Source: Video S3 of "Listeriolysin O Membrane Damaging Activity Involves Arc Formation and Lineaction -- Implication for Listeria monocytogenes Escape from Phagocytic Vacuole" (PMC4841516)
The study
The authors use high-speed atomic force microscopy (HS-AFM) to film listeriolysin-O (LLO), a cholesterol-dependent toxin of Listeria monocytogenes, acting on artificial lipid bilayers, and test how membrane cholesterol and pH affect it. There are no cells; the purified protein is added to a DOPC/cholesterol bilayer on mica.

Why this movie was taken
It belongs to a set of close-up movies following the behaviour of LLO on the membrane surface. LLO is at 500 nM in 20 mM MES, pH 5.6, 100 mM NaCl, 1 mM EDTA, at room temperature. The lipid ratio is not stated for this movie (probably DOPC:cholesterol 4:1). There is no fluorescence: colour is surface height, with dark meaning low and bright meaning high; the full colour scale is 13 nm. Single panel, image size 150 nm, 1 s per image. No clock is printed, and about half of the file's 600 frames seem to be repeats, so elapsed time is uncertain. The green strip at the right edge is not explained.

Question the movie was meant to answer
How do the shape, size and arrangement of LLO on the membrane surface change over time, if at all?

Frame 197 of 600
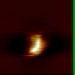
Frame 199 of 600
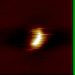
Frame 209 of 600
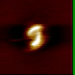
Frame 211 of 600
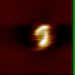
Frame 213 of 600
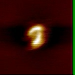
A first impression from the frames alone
A whole arc joins the existing arc in one image, with its concave side facing the shared interior. Seen: up to 208 there is one ridge of about 25-30 nm. At 209 a second curved ridge of similar length lies at its upper end, and the first ridge has not shortened. It stays for the rest of the movie, with no intermediate lengths. Established: CDC subunits have defined side faces and a fixed inward face, so only some encounter geometries should be productive. LLO arc fusion has been reported, whereas suilysin is described as growing monomer by monomer. Inference: a preformed, tall (prepore-like) oligomer diffused in and docked before any visible insertion. If general, arc coalescence could be a major route from arcs to rings at acidic pH.

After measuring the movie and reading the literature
Toxin arcs join as ready-made pieces
A second ready-made arc of the Listeria toxin appears beside an existing arc between one image and the next and stays there, which is the arc "annealing" that the source paper already describes and pictures.

What could not be tested comes first: the arriving piece was not filmed on its way, imaging force was not varied, and heights were not calibrated. Diffusion, independence from the tip and prepore state are therefore inferred, the last from the paper's label.

Listeriolysin O builds arcs on cholesterol-containing membranes. The question was whether an arc can gain a whole second arc at once. Here it does. Until image 208 there is one ridge; in 209 a second curved ridge of nearly equal length sits at its upper end. The old ridge measures about 28 nm before and 31 nm after, the newcomer about 27 nm. Footprint jumps by 545 nm2, the largest of 599 changes. The old ridge does not shift, the new site was empty for ten images, and re-centring comes one image later. A tip change, offset or split is very unlikely.

Counting all close-ups, 5 such additions occur in 3 of 4 movies: three here (76, partly reversed; 209; 276), one in S2, one in S4; S5 has none. The counter also fires on late noisy frames and falls, so I rely on steps that are visible in the images.

Docking of a preformed piece is the best explanation. Growth of about ten subunits within one image remains a weak rival, and tip-assisted docking a modest one.

The orientation claim is only half right. The new arc's hollow faces the old arc, but the contact is T-like: the old ridge's top lies 10-13 nm below the newcomer's chord, about two thirds along it, and the newcomer pivots from 31 to 17 degrees. One contact cannot show that side faces choose productive encounters.

The finding is not new. The paper says annealing of neighbouring arcs was regularly observed, pictures this movie in Fig 2c, captions it so, and draws interlocked prepore arcs in Fig 7. Fusing LLO arcs were reported earlier; related toxins show merging or interlocked oligomers.

A small point remains. In 2 of 2 assembly movies, steps dominate: about 83% of net footprint growth here, and a doubling in one image in S2 after nine images without clear growth. Fig 2b instead draws a climb from about 3 to 24 nm before its jump to 52 nm, and quotes 5 nm/s. That rate may mix slow growth with docking. Two objects and uncertain timing make this a lead only; perfringolysin tracking found monomer addition dominant, which argues against extending it to other toxins.

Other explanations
1. Fast subunit-by-subunit growth within one image: about 4%. About 25 nm at the paper's 2.5 nm per subunit is about 10 subunits in 1 s, versus the paper's 2 per s. Not excluded by 1 s images.
2. Tip-assisted docking of a nearby arc: about 5-10%. Set-point is gentle (0.9 of 1 nm) and the old ridge did not move, but streaks in 194-208 show loose or mobile material, and no force control exists.
3. Tip change, double tip or re-centring: under 2%. Old ridge unchanged, new ridge at a different angle and later pivoting.
4. Omitted frames at 208-209: under 3% as a cause of the jump; perfect registration speaks against it, but the printed times in Fig 2 do not match a simple frame count, so timing is uncertain.
5. Chance rather than face-directed orientation: cannot be told from one contact.

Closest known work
PMC4841516 (source, opened): the same event, called annealing; nothing of the main claim is left as new. 
Nearest other, PMC5381700 (opened, passages): LLO arcs coalesce and fuse by time-lapse AFM; slower imaging, inserted arcs. 
PMC9884259 (opened, passages): SLO oligomers diffuse and bind into rings without gradual subunit growth; pore state, after washing. 
PMC10086847 (opened, passages): PFO multisubunit complexes merge (median 26 before, 58 after), but monomer addition dominates. 
PMC4381977 (opened, passages): suilysin interlocked arcs, mobile prepores, noncooperative assembly; inserted interlocked arcs do not merge into rings. 
PMC9457685 (abstract only): PFO oligomer grows irreversibly from a dimer. 
Left as new, small: per-event step sizes, and the S2 mismatch with Fig 2b.

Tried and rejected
Offset at 208-209: rejected, zero shift. Hidden precursor growing at the site: rejected, flat signal. Splitting of the old ridge: rejected, length kept. Exact frame repeats: none. Collinear end-to-end joining: came out against, T-like contact. Step counter alone as proof: rejected, it also fires on late noisy frames and on falls. S4 area after frame 17: unreliable, the threshold splits the object. Force dependence and absolute height: cannot be tested with these files.

